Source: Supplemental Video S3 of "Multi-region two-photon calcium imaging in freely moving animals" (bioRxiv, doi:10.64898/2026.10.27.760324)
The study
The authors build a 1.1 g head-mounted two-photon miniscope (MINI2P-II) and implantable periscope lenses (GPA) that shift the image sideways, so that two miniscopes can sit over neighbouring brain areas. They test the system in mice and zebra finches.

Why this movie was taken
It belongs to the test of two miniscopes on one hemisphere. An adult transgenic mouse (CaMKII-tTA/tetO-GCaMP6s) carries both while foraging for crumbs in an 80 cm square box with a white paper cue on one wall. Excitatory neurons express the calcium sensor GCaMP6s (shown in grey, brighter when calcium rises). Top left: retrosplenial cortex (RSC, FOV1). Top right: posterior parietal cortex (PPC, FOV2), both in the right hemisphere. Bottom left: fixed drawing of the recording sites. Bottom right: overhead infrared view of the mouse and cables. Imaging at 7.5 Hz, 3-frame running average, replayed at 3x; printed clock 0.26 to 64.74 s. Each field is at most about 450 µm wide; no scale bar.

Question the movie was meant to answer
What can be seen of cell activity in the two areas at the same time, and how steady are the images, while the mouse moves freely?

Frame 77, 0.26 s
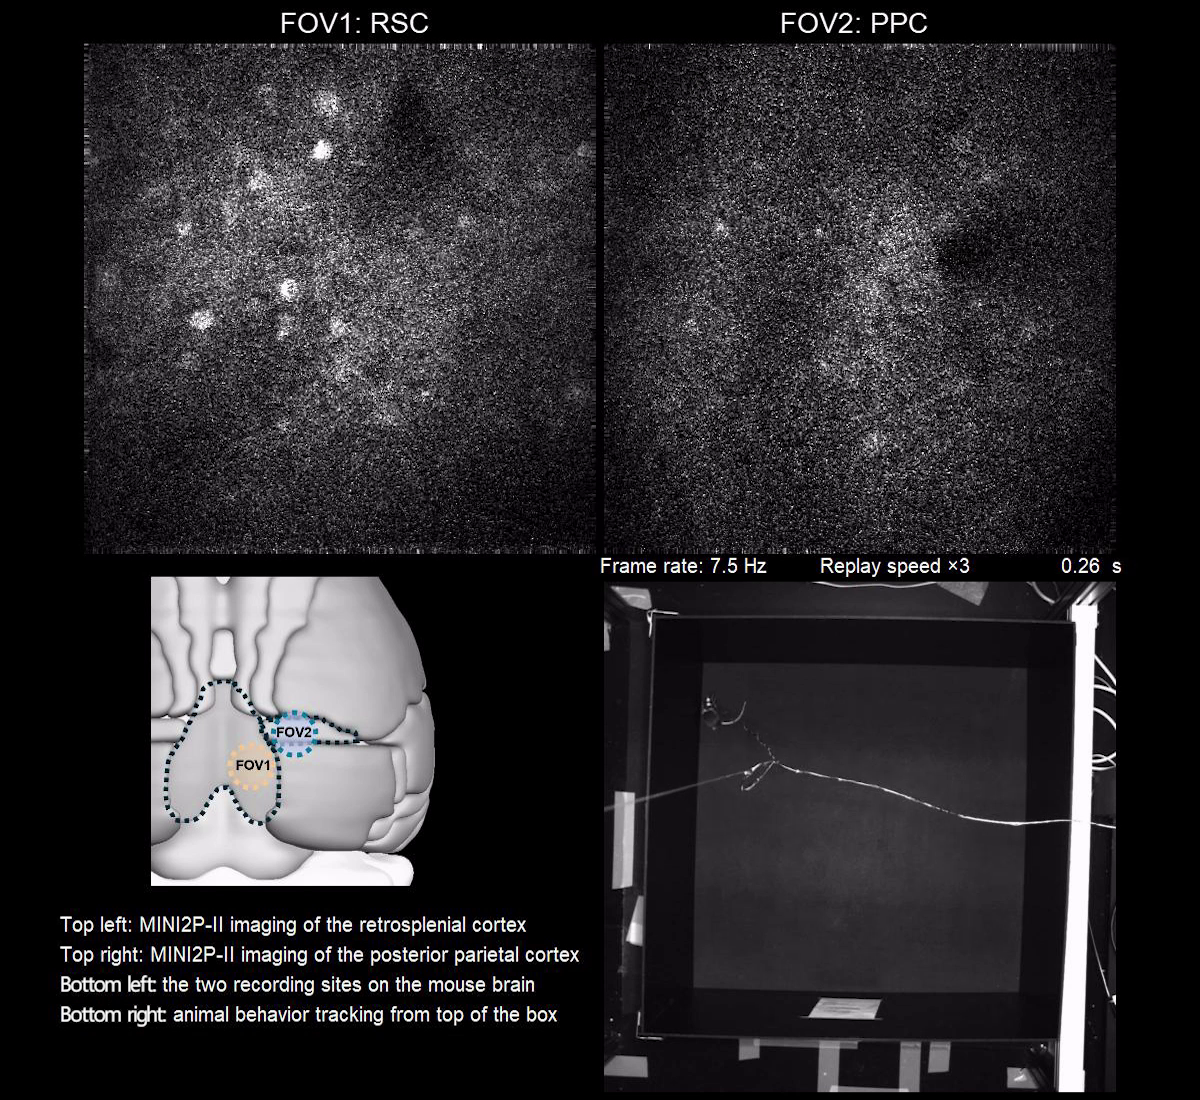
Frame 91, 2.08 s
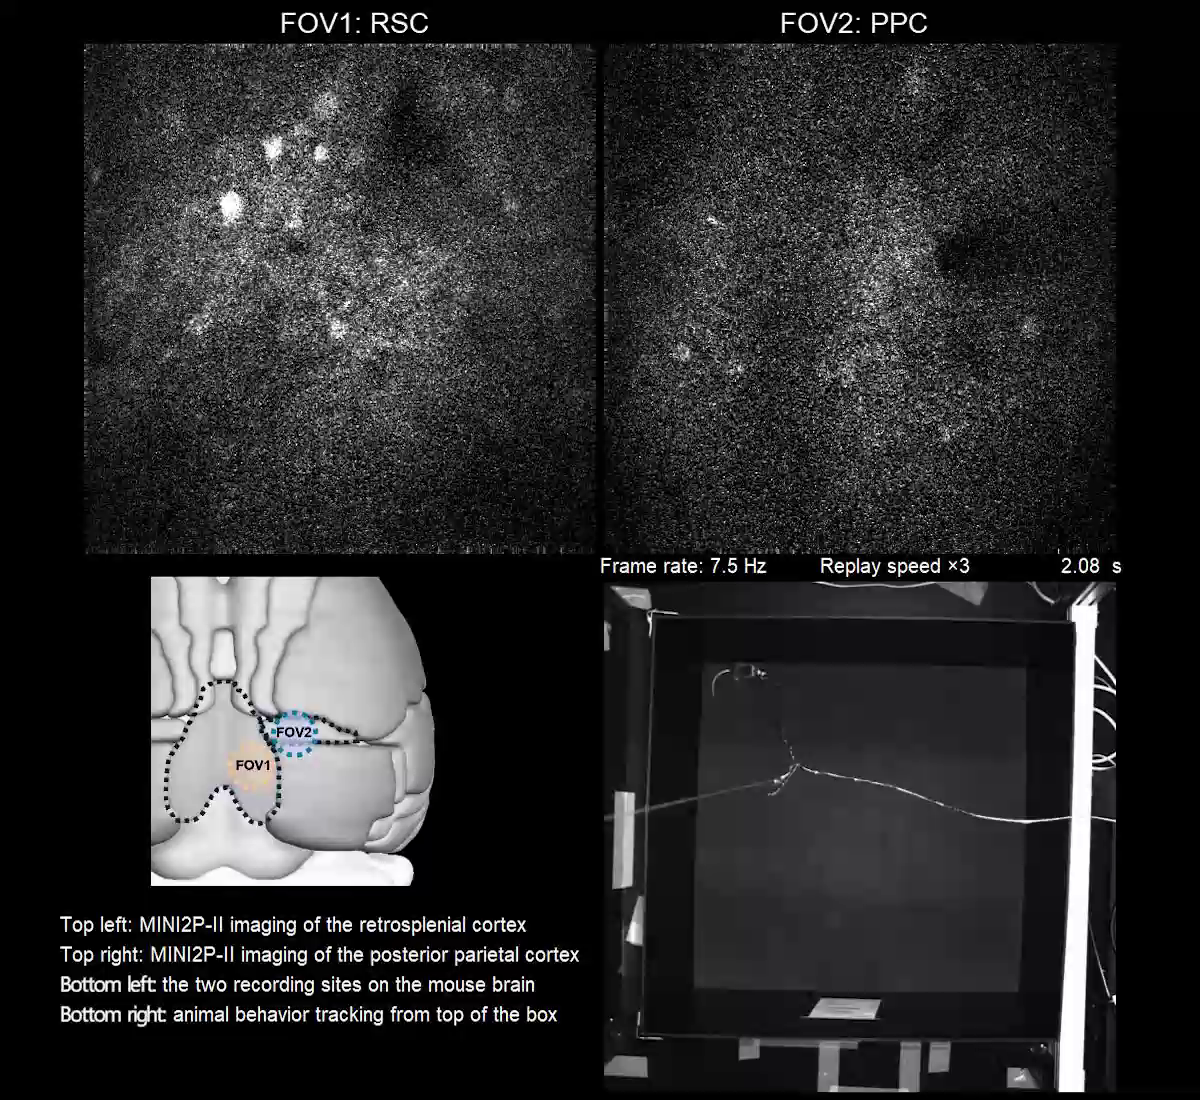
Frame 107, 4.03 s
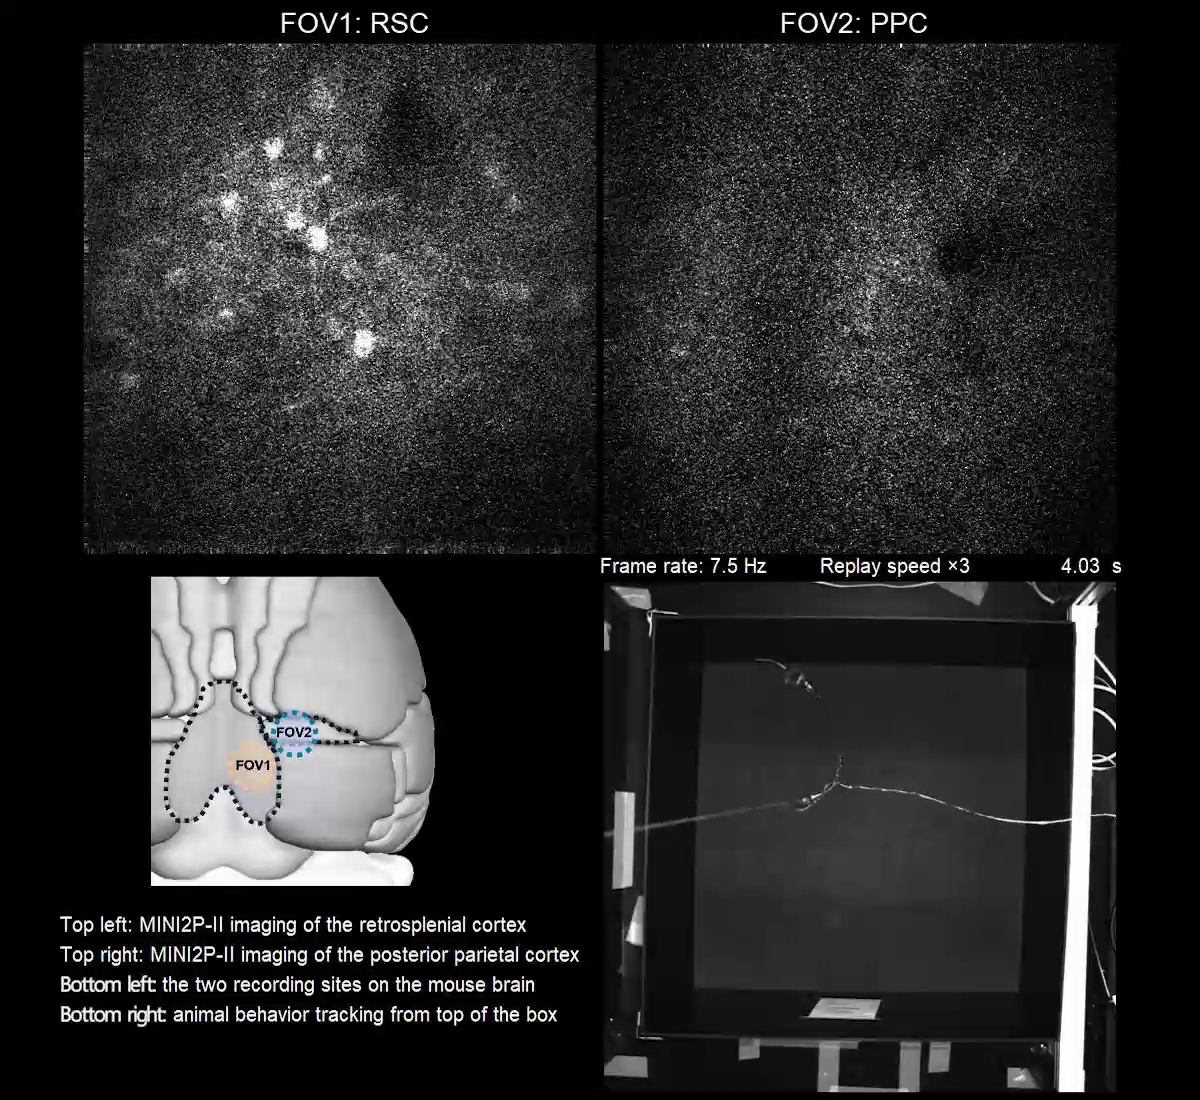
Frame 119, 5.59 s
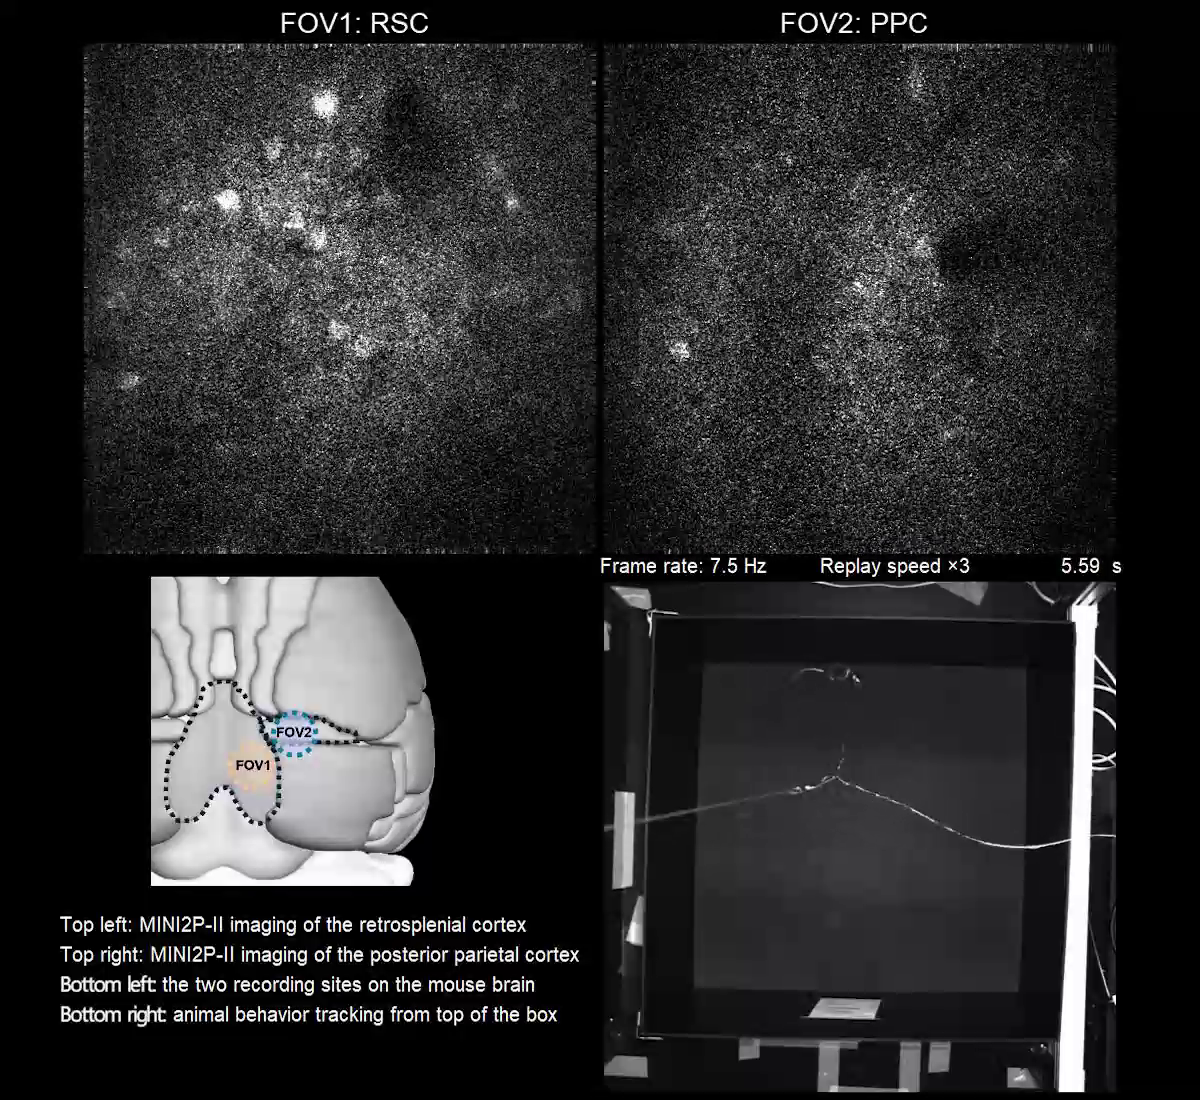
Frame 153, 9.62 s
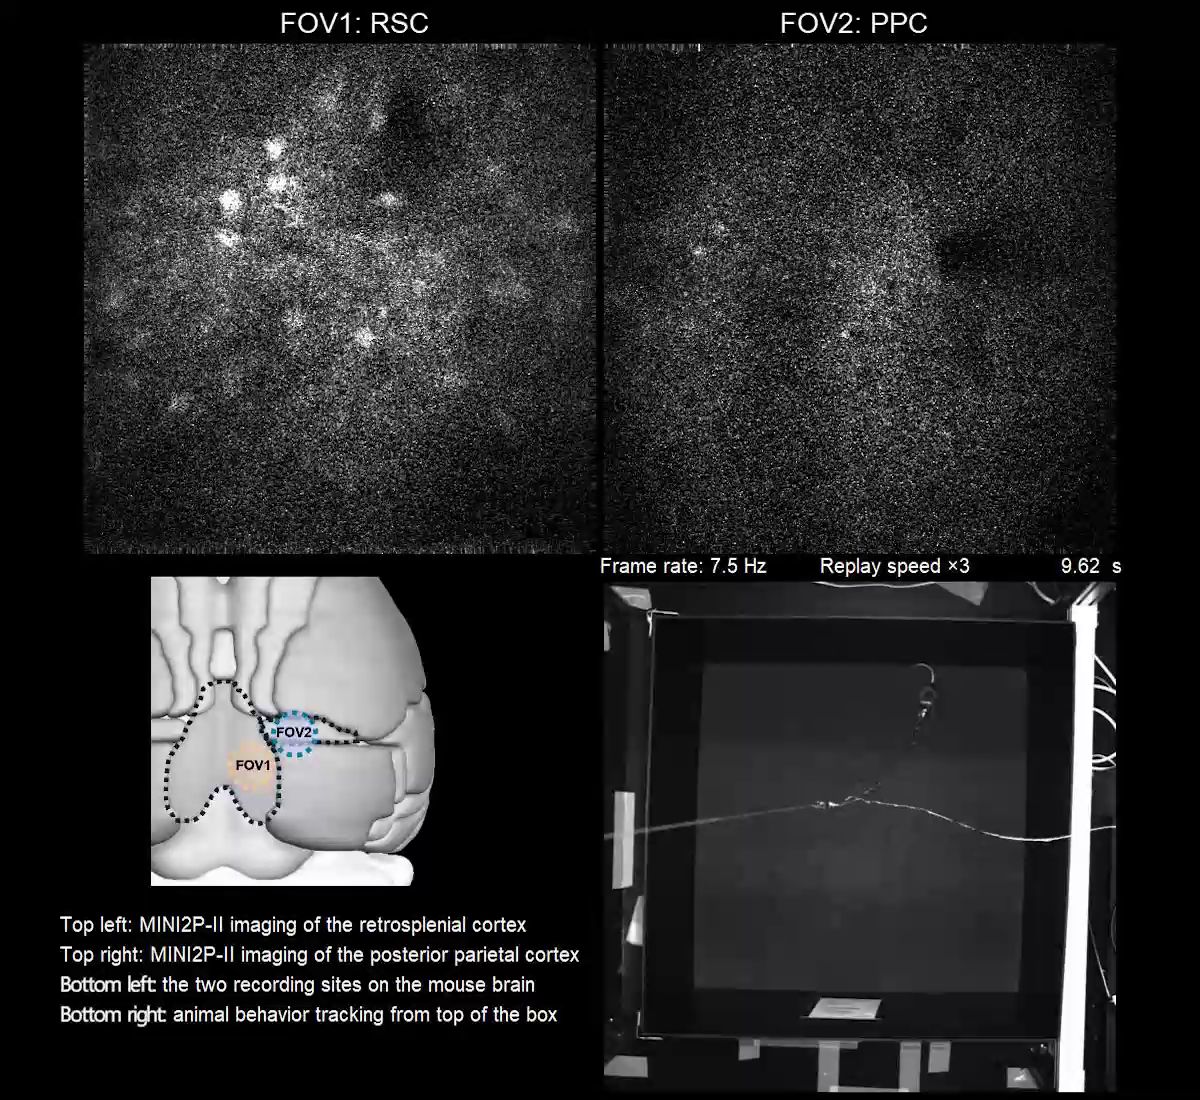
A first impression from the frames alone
One RSC neuron seems to fire mainly when the mouse is in the box interior and to stay quiet at walls and corners. Seen in frames: this soma is not bright while the mouse is along the far wall (0.3-11.7 s). It flares near 13-15 s as the mouse leaves that wall. It is bright or moderate through much of the stay in the interior (20.4, 27.8, 29.6, 31.5, 33.4-34.1 s), dims near the cue wall (35.2-38.9 s), and is intense again in the interior (40.7 and 44.5-46.5 s). It fades as the mouse approaches the far corner (48-51 s), returns in the interior (53.7-55.5 s), and is quiet in the cue-side corner (56.8 s onward). The notes describe these flares separately and do not link them to location. A neighbour about one soma away fires near the wall at about 3.4-5.7 s and must not be confused with it. Established: rodent RSC contains cells tuned to position and boundaries. Inference: this cell may prefer the interior, a distance from walls, or an egocentric boundary arrangement. Weak spots are its dimness at 16.9-18.6 and 22.2 s in the interior, slow sensor decay, and few visits.

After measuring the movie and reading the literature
A brain cell that goes quiet near walls
In one minute of film, one bright cell in the mouse's retrosplenial cortex showed no new flare during any of four visits close to a wall and flared eight times in the open; the paper already reports a class of wall-suppressed cells in what looks like the same recording, although it does not say whether this cell is one of them.

First, what failed: the film cannot show which side of the animal matters. The mouse never came within 15 cm of a wall with that wall on its right, and adding egocentric direction to plain wall distance improves the fit no more than shuffles do (p 0.33 and 0.42).

What is seen concerns one cell in one mouse for 65 s. A bright retrosplenial soma, cleanly separable from a neighbour that fires along the far wall, had eight detected flares, all with the head at least 16.5 cm from every wall. In four visits within 12 cm of a wall no flare began. Two visits were silent throughout, though one lasted 0.4 s; in the other two, signal carried in from the interior fell to baseline. Mean signal rises from 4-12 grey levels within 10 cm to 84-110 at 15-30 cm. Correlation with wall distance capped at 20 cm is 0.72, the highest of 56 cells and beyond all shuffles. It holds in both halves, while moving, and under tracking jitter. Motion, brightness drift and neighbour mixing do not explain it.

Several measurements cut the other way. The cap was chosen after seeing the curve, and uncapped distance (0.61) is not significant across the family of cells. The rising phase alone correlates weakly (0.24). Of 184 near-wall frames 23 are bright; of 309 frames beyond 15 cm 23 are silent. The cell is dim in mid-box at 17.5-19 and 22-24 s while the mouse barely moves, and silent at 36.5-39 s although 11-20 cm from walls. A leftward field does not rescue that last silence: the cell came on at 39-40 s with the left wall at the same distance. Behind-left distance alone does give the highest single correlation, 0.80.

The best reading is a wall-suppressed cell, side undetermined (about 72%; leftward 42%, side-free 30%). Cause, stability and cell class are untested, and nothing is claimed beyond this soma.

The source paper already has the phenomenon. Its Fig. 4H field looks like this one, with the soma unlabelled. From 40 minutes it defines inverse egocentric boundary cells, less active near walls, 23% of 149 RSC neurons, with a left-suppressed example and ring-like maps in Fig. S5. Fig. S4 adds only surgery. The opened rat papers describe RSC cells excited by walls. What remains is one visible example, not new biology. A side-free open-space cell stays possible but needs the full session.

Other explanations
Chance match of a slow trace with few visits: 12%; shuffles oppose it, but only 4 bouts, two of them with carried-over signal, and the uncapped measure fails family-wise. Behavioural state (still or thigmotactic at walls, foraging inside): 8%; slow and fast frames are both low within 8 cm (-5, 17) and both high inside 20 cm (88, 98), speed R2 0.04, but dim spells at 17.5-19 and 22-24 s coincide with near-immobility and rearing or feeding cannot be scored. Allocentric place or centre field: 7%; centre-distance R2 0.42, lower than capped wall distance; the cell fires at several separate places. Artefact (motion, focus, bleaching, neighbour mixing): 1%; residual shift at most 1 px apart from the two black end frames, mean brightness r = -0.11, repeated recovery.

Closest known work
Nearest: the source preprint 10.64898/2026.10.27.760324 (opened). Same: wall-suppressed RSC cells in what looks like the same field, from 40 min with shuffles and split halves. Left over: only the tie to this one soma in this minute, which is not new biology. PMC7609058 (opened, passages): rat RSC border cells with egocentric and contralateral bias, distances up to about 20 cm; they are excited by walls, not suppressed. PMC11399390 (opened, passages): rat RSC egocentric bearing cells that raise firing near inserted walls. PMC7035004 (recalled as Alexander et al. 2020, whose method the source adapts): not in the open collection, so a lead only. PMC10834499 (abstract only): subiculum boundary vector cells with inhibitory components; other region.

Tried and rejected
Leftward specificity: tested and not supported beyond wall distance (p 0.33, 0.42); an earlier statement that left distance explains the 36.5-39 s silence is withdrawn, since the cell came on at the same left distance. First automatic cell list missed the target and picked its wall-active neighbour; repeated with the target forced in. Motion, brightness drift and neighbour mixing rejected. Speed and linear heading rejected as main drivers (R2 0.04 each). Matching the soma to paper cell #3 left open. Check on the method: it also finds cells of the opposite sign, 14 of 56 higher near walls (uncorrected p<0.05). Not run, not possible here: full-session map, deconvolved spikes on unclipped data, wall-on-right visits.

